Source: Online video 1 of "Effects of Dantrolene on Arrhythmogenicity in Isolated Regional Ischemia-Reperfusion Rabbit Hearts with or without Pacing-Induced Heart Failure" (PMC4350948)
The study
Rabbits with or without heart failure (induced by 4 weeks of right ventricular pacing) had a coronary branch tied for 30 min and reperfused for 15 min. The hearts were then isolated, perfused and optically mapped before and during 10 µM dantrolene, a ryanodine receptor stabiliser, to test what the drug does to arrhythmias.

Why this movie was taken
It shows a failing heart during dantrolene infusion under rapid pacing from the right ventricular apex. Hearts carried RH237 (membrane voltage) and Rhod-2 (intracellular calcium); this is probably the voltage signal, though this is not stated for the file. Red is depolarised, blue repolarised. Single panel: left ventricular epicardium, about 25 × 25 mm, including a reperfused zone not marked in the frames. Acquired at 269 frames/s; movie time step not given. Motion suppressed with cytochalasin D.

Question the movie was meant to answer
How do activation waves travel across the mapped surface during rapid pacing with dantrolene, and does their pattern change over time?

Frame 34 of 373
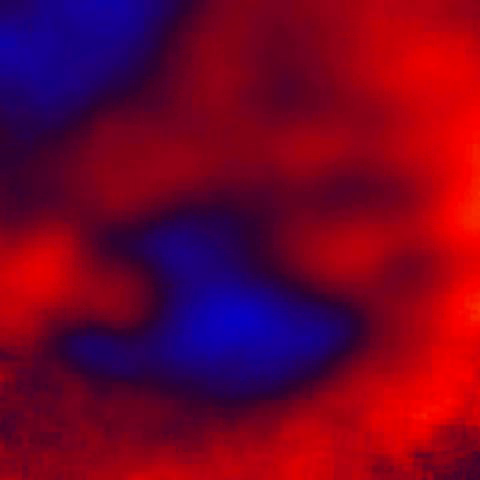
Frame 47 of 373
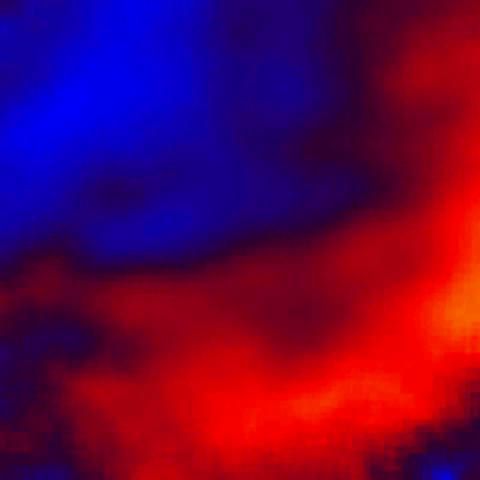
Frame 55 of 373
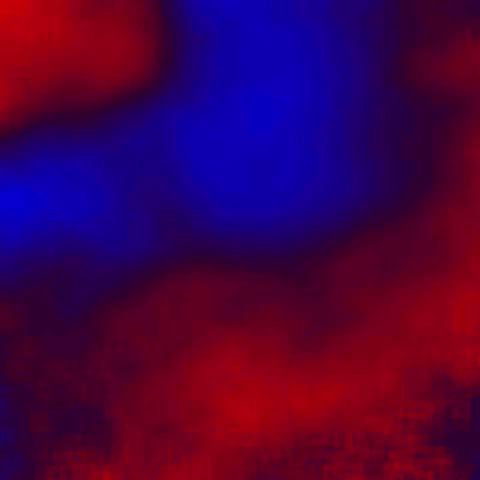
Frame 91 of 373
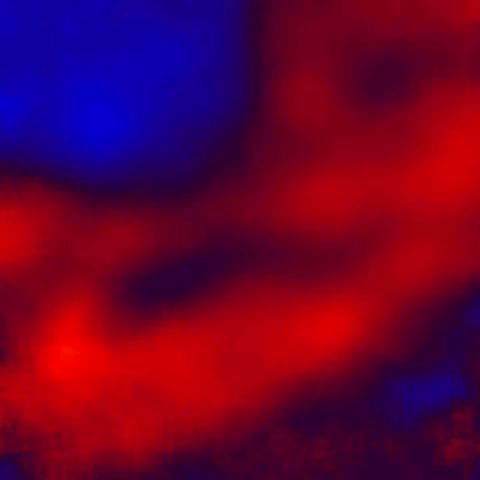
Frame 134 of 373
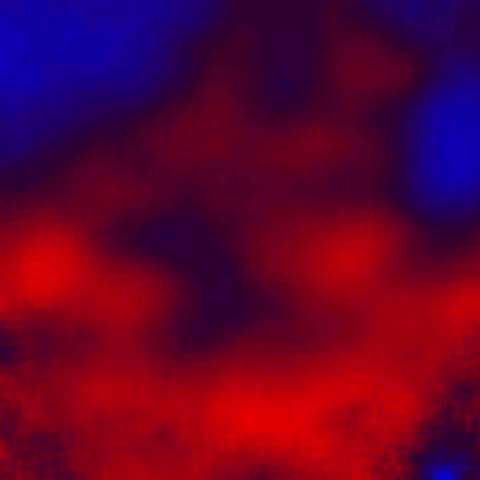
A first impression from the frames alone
Basal-lateral muscle behaves as a separate rate domain, with about three responses to four entries in a repeating delay-and-drop cycle. Seen: delays from corner entry to basal-lateral firing are about 22, 32 and 53 frames, then no separate response to beat four. They are then about 27, 48 and 63 frames, with none to beat eight by the movie's end. The corner fires about every 44 frames on average, while the edge fires every 57-68. Known: Wenckebach-like periodicity arises where conduction recovers more slowly than the driving rhythm, and frequency domains with intermittent block occur in fast ventricular rhythms. Inference: one failing epicardium may contain a rate boundary across which beats are dropped in a pattern. The fairly even edge rhythm also fits a slower independent source that only appears phase-locked. Two cycles are too few to decide.

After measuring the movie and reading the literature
Skipped beats at heart's edge: a detour
One upper edge of a failing rabbit heart fired six times while the entry corner fired eight, but one late beat clearly came round from below, so a repeating delay-and-drop rhythm is not supported.

The tests that would settle a conduction ratio (long raw traces, stepped pacing, local refractory periods) cannot be run on this movie, and two cycles in one heart are all there is.

The count itself holds. The entry corner fires eight times (63 of 64 pixels) and the upper right edge six times (28 of 28 pixels inside the mapped outline). With the first reader's pairing, delays are 19, 30, 48, none, then 19, 42, 62, none. The images are mostly doubled, so one frame is about 2 ms.

The reading as a repeating delay-and-drop cycle is not supported. First, the slow strip is small: the lower right edge answers all four paced entries (33, 82, 132, 175), so the lateral wall is not one slow domain.

Second, one long 'delay' is a detour. Corner beat 3 reaches about column 41 at frames 113-121; the outer columns fire at 145-150. Meanwhile red spreads along the bottom and climbs the edge. Corner beat 4 then meets tissue that has just fired, which fits one of the two missing beats. This is clear for 1 of 6 edge beats. Two others run down the edge with the corner wave, and three are simultaneous or mixed.

Third, the second cycle is not a repeat. Pacing ends at about 620 ms in Figure 5a and fibrillation follows; the fourth entry is the 600 ms map. The sixth edge beat also follows corner beat 8 by 19 frames, so its pairing is ambiguous.

Fourth, rising delays are weak evidence. A slower edge with no link to the corner gives the same two rising triplets in 43% of simulations, or 20-63% with other settings.

Several results go against my own reading. Edge beat 6 is not a clean wave from below. The climb in beat 3 stalls for about 17 frames over about 2 mm, so a hidden route or a second source remains possible. Edge intervals are rather even. Small edge shortfalls also appear in parts of the other movies, which are weak controls.

The paper draws the beat-3 event: arrows at 556 and 600 ms climb the right edge and turn back along the top, and its text names functional block and figure-8 re-entry. All six figures were opened. The nearest other paper opened, PMC8473906, describes the same route to fibrillation in the same model. Only the six-to-eight count is left as new. Why this strip blocks is untested.

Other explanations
1. True Wenckebach-like delay and drop, corner to edge (about 8%). For: delays rise before a miss, twice under one pairing; edge beats 1 and 4 do continue the corner wave. Against: beat 3 arrives from below; cycle two lies in VF and can be paired otherwise; the null gives the pattern in 20-63% of runs; the lower edge is 1:1 for four paced entries. The needed test (delay versus recovery over many cycles) cannot be run with n = 5.
2. Independent slower lateral source (about 7%). For: even edge intervals, slope -1, and the stall before the edge fires in beat 3. Against: beats 1 and 4 are continuous with the corner wave, and there is no fixed earliest site. A source outside the field is not excluded.
3. Masking, blur or colour scaling creating the missing beats (about 10%). For: part of the strip is outside the outline; a low deflection at 114-115 is lost at the outermost columns. Against: 28 of 28 inside pixels give six beats, and signal SD there is not low.

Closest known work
PMC4350948 (source, opened): nearest; very probably the same seconds. It draws the block and the right-edge detour of beat 3. Left as new: only the count of six edge beats to eight entries in this strip.
PMC8473906 (opened, passages): same laboratory model; paced beats block at the IR border, a wave goes round the nodal line, breakthroughs, VF. Same mechanism, with hypothermia and rotigaptide instead of dantrolene.
PMC4935945 (opened, passages): simulated human ventricle; fast waves meeting a long-refractory region conduct with 1:2 Wenckebach block. Closest to the first reader's idea, but a simulation with a steady driver.
PMC6516663 (opened, passages): rabbit optical mapping linking discordant alternans and uneven conduction to re-entry and VF; passages read give no local beat ratio.
PMC6215772 and PMC3465829 (search hits, not opened): frequency-mapping reviews.

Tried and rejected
- My own earlier claim that both long-delay beats (3 and 6) run upward: only beat 3 does clearly; beat 6 is mixed.
- My own earlier claim that missing beats are collisions: seen for one of two.
- Repeated frames as the cause: no. Splices: none stand out (largest step 47.5, mean 29.8).
- Threshold: a low extra deflection at 114-115 appears on columns 42-44 at low prominence.
- Null sensitivity: 20-63% over three means and three SDs.
- Lagged correlation of the edge with (10,36) 0.71, lower right 0.41, top middle 0.34, corner 0.33; the strong neighbour value partly favours arrival across the top.
- Half-rise values with zero amplitude at window ends were discarded.

